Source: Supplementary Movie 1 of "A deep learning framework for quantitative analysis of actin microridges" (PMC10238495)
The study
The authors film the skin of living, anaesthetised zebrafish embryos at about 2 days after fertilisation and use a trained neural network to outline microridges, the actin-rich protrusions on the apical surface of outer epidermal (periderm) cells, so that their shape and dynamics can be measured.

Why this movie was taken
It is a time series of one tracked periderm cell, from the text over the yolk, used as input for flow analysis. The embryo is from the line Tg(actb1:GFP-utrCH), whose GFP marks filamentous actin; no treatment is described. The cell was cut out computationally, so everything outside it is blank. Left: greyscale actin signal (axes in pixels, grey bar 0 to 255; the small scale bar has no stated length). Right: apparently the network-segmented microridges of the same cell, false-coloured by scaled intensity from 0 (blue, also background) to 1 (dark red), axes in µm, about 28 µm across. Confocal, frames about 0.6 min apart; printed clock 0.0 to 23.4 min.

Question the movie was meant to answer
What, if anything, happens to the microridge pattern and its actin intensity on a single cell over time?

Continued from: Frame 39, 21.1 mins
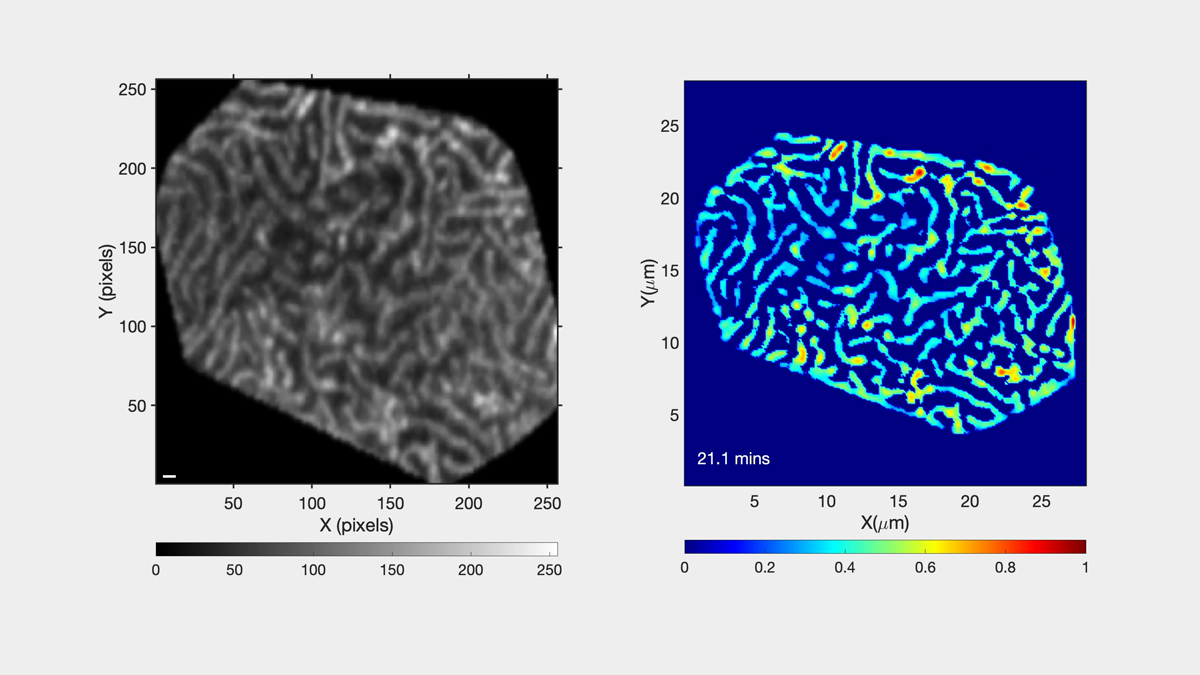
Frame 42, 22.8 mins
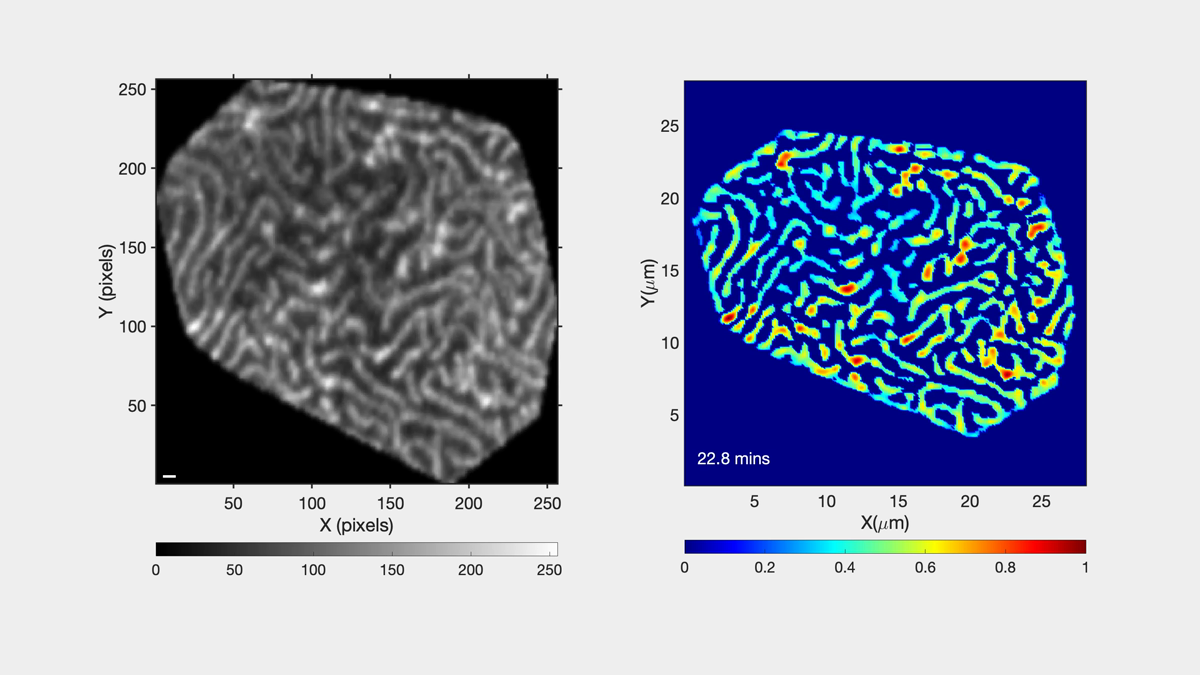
The cell holds two F-actin-rich zones while most individual foci turn over. The patch just below the upper border stays enriched from 21.1 to 22.8 min, strengthening and then splitting into several spots. The lower-right patch also remains, resolving into spots and short ridges, so it was not merely blurred detail. Both may be cortex where actin repeatedly assembles or contracts. Lower-left foci at 21.7 min and bright right-border spots at 22.2 min are shorter-lived, but haze moves from the upper half to the lower between those times, so focus probably accounts for part of their change.

Inside the right-hand border, a small spot at 22.2 min becomes a larger focus by 22.8 min as the long ridge beside it looks shorter and less continuous. Contraction may be gathering its actin, or new assembly may be adding some. The upper centre remains in short pieces in frame after frame, even when sharp, so its fragmented state is probably real in this part of the recording. A sloping ridge below it persists from 21.7 min. The flank ridges stay ordered.

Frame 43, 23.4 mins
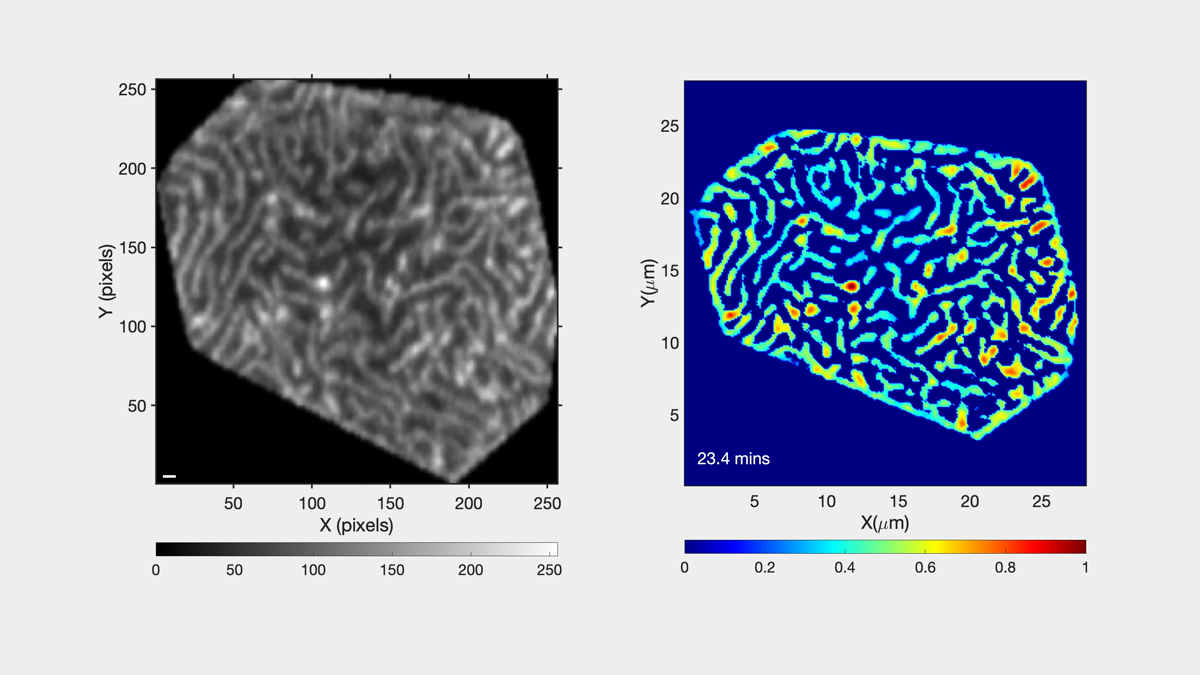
The cell concentrates F-actin into one compact focus left of centre, while the enriched patch below the upper border dissolves. An elongated bright piece at 22.8 min is now a rounder, more intense spot in nearly the same place, with a ridge leading into it. Contraction could have compacted existing actin or new assembly added to it; without a myosin marker I cannot choose. Inside the right-hand border, the large focus dims to small remnants while nearby ridges stay crisp, so its actin probably dispersed or disassembled. The long sloping ridge below it persists, so actin-rich foci can fade without the fold beside them. The upper patch's loss is less certain, because the upper and lower borders have both blurred.

This last image matches the image at clock 0.0 as closely as successive frames match each other, including the lower-right foci. The cell has not returned to its starting state: the series ending here probably leads directly into clock 0.0, so the printed clock does not give the true order. Read in the restored order, the maze and its ordered flank endure, most foci last one or two frames while a few hold for minutes, and the centre passes from short pieces to a long S-shaped ridge. No sustained cell-wide actin gain or loss can be established.

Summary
This periderm cell carries a maze of microridges, apical folds filled with an F-actin network that GFP-utrophin reports. In other zebrafish work, actin pegs coalesce into ridges as the cortex contracts (PMC7535935), and ridges bend, break and merge (PMC4309568). The maze is already formed and endures throughout.

The printed clock does not follow real time. The images at 5.6, 11.7, 17.8 and 20.6 min fit one another and not their neighbours, as if image files 1 to 9 had been sorted as text among the tens. The order that restores continuity is 5.6, 11.7, 17.8, 20.6 to 23.4, then 0.0 to 5.0, 6.1 to 11.1, 12.2 to 17.2 and 18.3 to 20.0. Apparent whole-cell jumps at the seams, including breakage at 17.8 min and repair at 18.3 min, are not events.

In the restored order the centre starts as short rods and dots. Two pieces appear to join into an S-shaped ridge by clock 8.9 min, which lasts about 9 to 10 minutes. From 17.2 min a focus marks a junction at its bend, and by 20.0 min its upper half probably has a new partner.

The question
The movie answers partly. The pattern changes gradually: the fine ridge layout becomes less alike with time in the flank and centre equally, but ridge direction along the left flank barely alters, whereas central ridges reorient. F-actin foci turn over faster. Most appear in one frame only (0.56 min), yet 19 last five frames or more, against two or three when frames are shuffled. The lower-border focus persists from clock 15.0 to 20.0 min, about 4.5 minutes in restored time, to the end of the recording. The upper-left focus fades amid resolved ridges between 6.7 and 7.2 min, good evidence for local actin turnover.

Cell-wide actin cannot be judged, because each image is scaled to its own brightest point. Ridge contrast against the cell mean falls by about a fifth over the restored series, which focus, bleaching or real change could cause. Contraction and assembly cannot be told apart.

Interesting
First, ridge order differs within one cell: flank direction is kept, while the centre rewires. Tension or keratin bracing might align the flank. I am confident of the difference, not the cause. Keratin imaging and laser cuts of the cortex on each side could test it.

Second, some sites gather actin for minutes or again after a gap. A lower-right site is enriched in most frames from clock 0.0 to 8.3 min, and the upper-left ridge meeting point is bright at 6.1 to 6.7 min and again at 9.5 min. Such sites may be active cortex; confidence is moderate for persistence and low for recurrence. The likeness of 23.4 min to 0.0 min is not recurrence, because those frames are probably consecutive. Longer z-stack series with a membrane marker would test recurrence against chance.

Third, the central node from 17.2 to 20.0 min sits where ridges seem to exchange partners. Foci at junctions may mark where ridges break and merge; confidence is low to moderate. Faster imaging with a myosin II reporter, then myosin or Arp2/3 inhibition, could separate contraction from assembly.

